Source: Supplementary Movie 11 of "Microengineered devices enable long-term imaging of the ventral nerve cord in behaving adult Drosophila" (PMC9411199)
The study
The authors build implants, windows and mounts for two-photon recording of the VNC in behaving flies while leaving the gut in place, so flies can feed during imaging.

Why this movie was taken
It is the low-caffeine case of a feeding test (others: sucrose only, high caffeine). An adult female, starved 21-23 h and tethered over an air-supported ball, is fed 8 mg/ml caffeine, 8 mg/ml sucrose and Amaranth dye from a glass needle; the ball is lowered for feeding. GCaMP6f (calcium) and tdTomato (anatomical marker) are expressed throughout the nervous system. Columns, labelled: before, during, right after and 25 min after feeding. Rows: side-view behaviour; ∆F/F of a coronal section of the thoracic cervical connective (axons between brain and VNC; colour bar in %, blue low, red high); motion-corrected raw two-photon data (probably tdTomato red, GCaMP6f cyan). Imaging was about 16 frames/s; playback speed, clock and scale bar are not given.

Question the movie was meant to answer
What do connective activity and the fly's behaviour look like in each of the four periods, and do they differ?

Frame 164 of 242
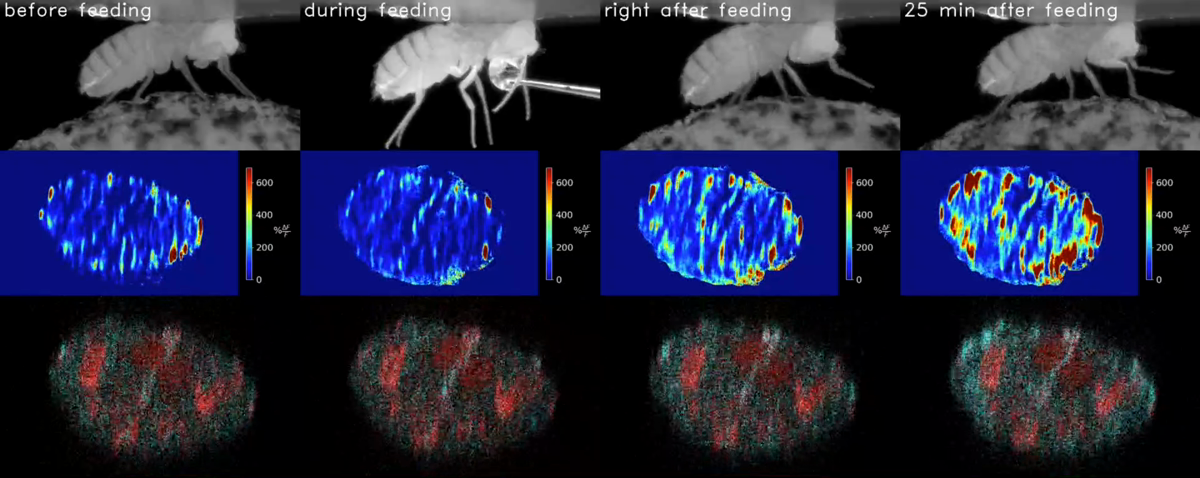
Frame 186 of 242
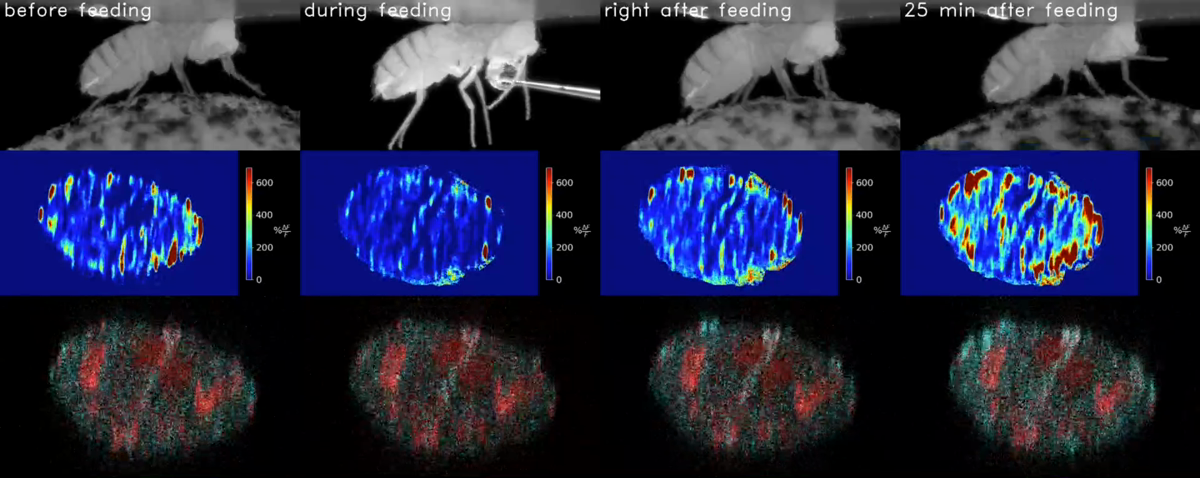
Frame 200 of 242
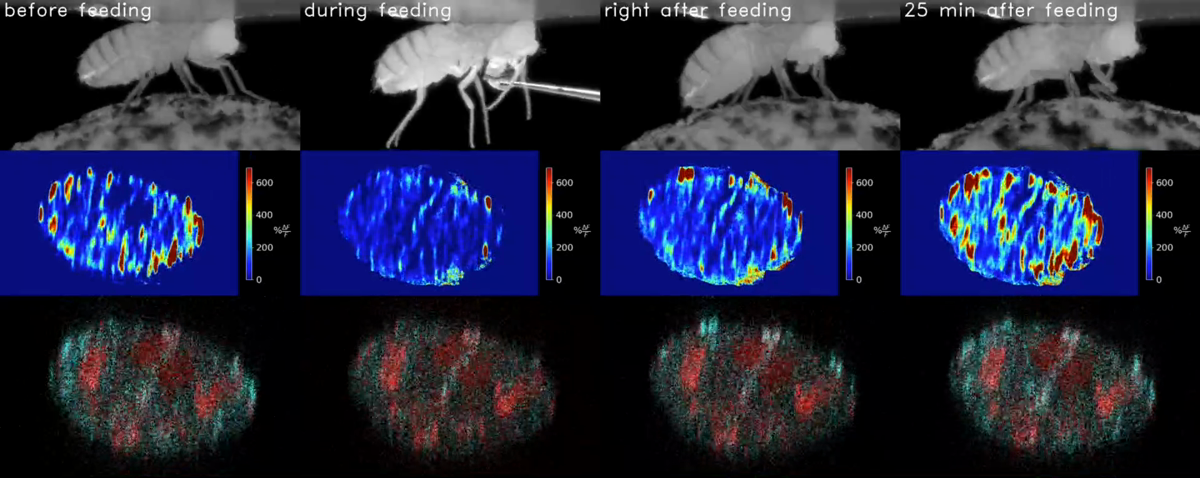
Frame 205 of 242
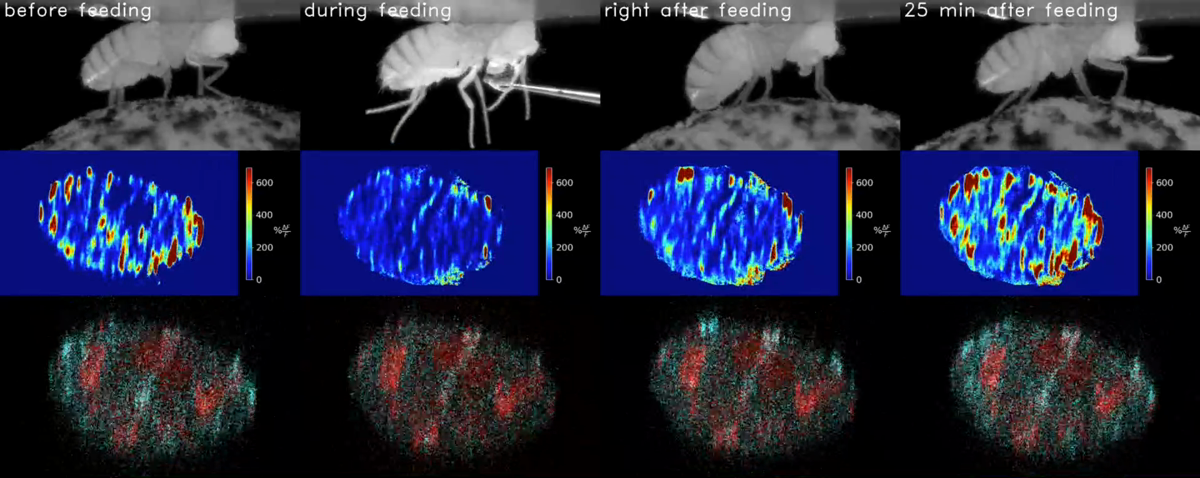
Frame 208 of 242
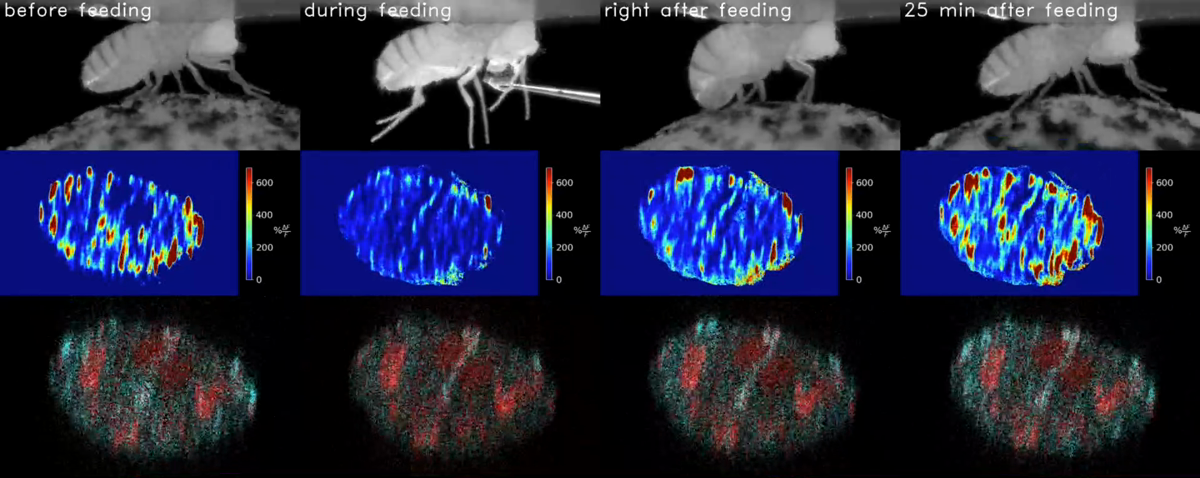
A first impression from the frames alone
Dorsal-edge axons rise while the walking-linked axons fall, then ease as those axons rise again. Seen: after the second movement bout, core and ventral axons dim (164-200) while a small dorsal-edge group brightens to saturation (clearest 186-208). When stepping resumes, the ventral, lateral and core axons climb and the dorsal group slowly eases (215-242). Whole-tissue movement, focus drift or bleaching should push the groups the same way, so opposite trends favour separate signals. A dorsal group at a similar position also brightens in the standing, pre-feeding fly (28-42) and stays saturated through the 25-min pause (69-90). Inference: these axons may report standing, held-out forelegs, arousal or internal state rather than walking. Their slow easing during stepping means they are not simply switched off by it.

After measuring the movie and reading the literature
Dorsal nerve fibres brighten apart from walking fibres
In one fly that had just fed, a small spot at the top edge of the neck nerve bundle brightened while the fly stood and dimmed when it next walked, opposite to walking-linked fibres, but the same spot did this at only two of four walking starts and not in the other two flies checked.

Most axons in the fly's neck connective brighten when it walks; the core axons here do so in 3 of 3 ball periods. Does a dorsal-edge group do the opposite? In one clip of one fly, yes; as a rule, no. The spot falls at 2 of 4 clean walking onsets, both right after feeding.

In that clip the raw dorsal-left calcium signal rises from about 55 to 104 and returns to 57, while the core stays low and then climbs with stepping. I used the raw row because the dF/F row is saturated and denoised over 30 frames either side. The dorsal tdTomato strip shifts by 0.3-0.4 px in two bright windows, which counts against it; but moving the dim image by up to 3 px gives at most 67 of the 122 observed. Displayed red also rises. Much of this fits colour leakage, but a residue remains, so a small depth change is not excluded.

Two parts of the description need correcting. Core axons fade by about frame 162; the dorsal group rises only around 180-192. And raw dorsal signal falls from 130 to 81 in about 12 frames at walking onset; the drawn-out fall in dF/F is largely processing.

Does it encode standing? The evidence is weak. Correlations with motion at the three motion-opposed sites (-0.54, -0.38, -0.60) do not pass circular-shift tests (p 0.11, 0.20, 0.08), and two of these positions are positively tied to motion before feeding (0.86, 0.56). The spot is dark in two still stretches. The one saturated in the 25-min pause is a neighbouring site. Held-out forelegs do not suffice, and proboscis extension matches right after feeding but fails before.

The dorsal form repeats in 0 of 2 other feeding movies analysed: Movie 10's dorsal axon follows walking and Movie 12's dorsal midline is largely independent. Movie 12 has motion-opposed sites elsewhere that overlap between periods, though not more of them than its shuffled null.

The paper plots whole-connective means for low caffeine and a midline dorsal region for high-caffeine waves. The nearest published result is rest-encoding descending axons among a walking majority; ascending neurons for rest, foreleg action and proboscis extension are also known.

Seen: a local signal that parts from walking axons in one clip. Untested: cell type, cause and behavioural meaning. I rate it a probable new case of a known kind.

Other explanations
1. Motion or depth artefact at the rim, about 0.1. For: tdTomato is dim there, the dorsal strip shifts 0.3-0.4 px in two bright windows, and some red rise remains after leakage correction. Against: in-plane shifts of up to 3 px give at most 67 of the 122 observed; spot-excluded shift is small. Out-of-plane motion is not testable.
2. Proboscis extension, about 0.15. For: in the right-after column it is out at 49-69, 97-117 and 181-205, all with raised signal. Against: retracted at 21-45 with signal about 87; before feeding it is fully out at 53-61 when the signal is lowest, 40. My automatic proboscis score was confounded by legs, so its null does not count.
3. Foreleg action. Held-out forelegs alone, about 0.05: out at 157-177 with baseline signal. Foreleg movement or grooming, about 0.15: r 0.48 (p 0.09), 0.16 (p 0.63) and -0.16 (p 0.23) in the three ball periods.
4. Walking preparation, about 0.1. For: the signal is higher at both right-after onsets than 15 frames earlier (63 -> 95, 113 -> 128). Against: 50 -> 49 before feeding and 71 -> 56 at 25 min: 2 of 4.
5. Caffeine or sugar state, about 0.05. Against: a comparable peak exists before feeding.
These overlap; they are not all exclusive.

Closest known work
Nearest: PMC9605690 (passages opened). Same connective section; about 60% of descending neurons encode walking and a very small fraction resting, placed medially near the giant fibres and at the lateral extremities, with less consistent places across animals. Differs: descending neurons only, no feeding. Left as new: only an example in one fed, pan-neuronally labelled fly, with imperfect and unidentified coding.
PMC10076225 (passages opened): identified ascending neurons encode resting (SS27485), foreleg-dependent actions, eye grooming and proboscis extension. Differs: sparse lines.
PMC11446846 (passages opened): Brake neurons halt during grooming, walk-OFF during feeding. Differs: no pan-neuronal connective map in passages read.
PMC6197219 (passages opened): earlier pan-neuronal connective imaging by this method. Passages read do not report this contrast.

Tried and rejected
Section drift and in-plane shift as the cause; duplicated frames; proboscis as sole driver; foreleg elevation as sole driver; consistent anti-walking coding of one ROI (r with walking 0.15, -0.44, 0.22, none significant); fall at every walking onset (2 of 4); dorsal-edge repeat in Movies 10 and 12. Positive control: the same regression finds the core axons' walking signal in 3 of 3 ball periods (r 0.90, 0.83, 0.70, p<0.01). The fraction of motion-opposed pixels exceeds no shuffled null in any column with the fly walking on the ball. Not run: out-of-plane motion test, cell-type identification.

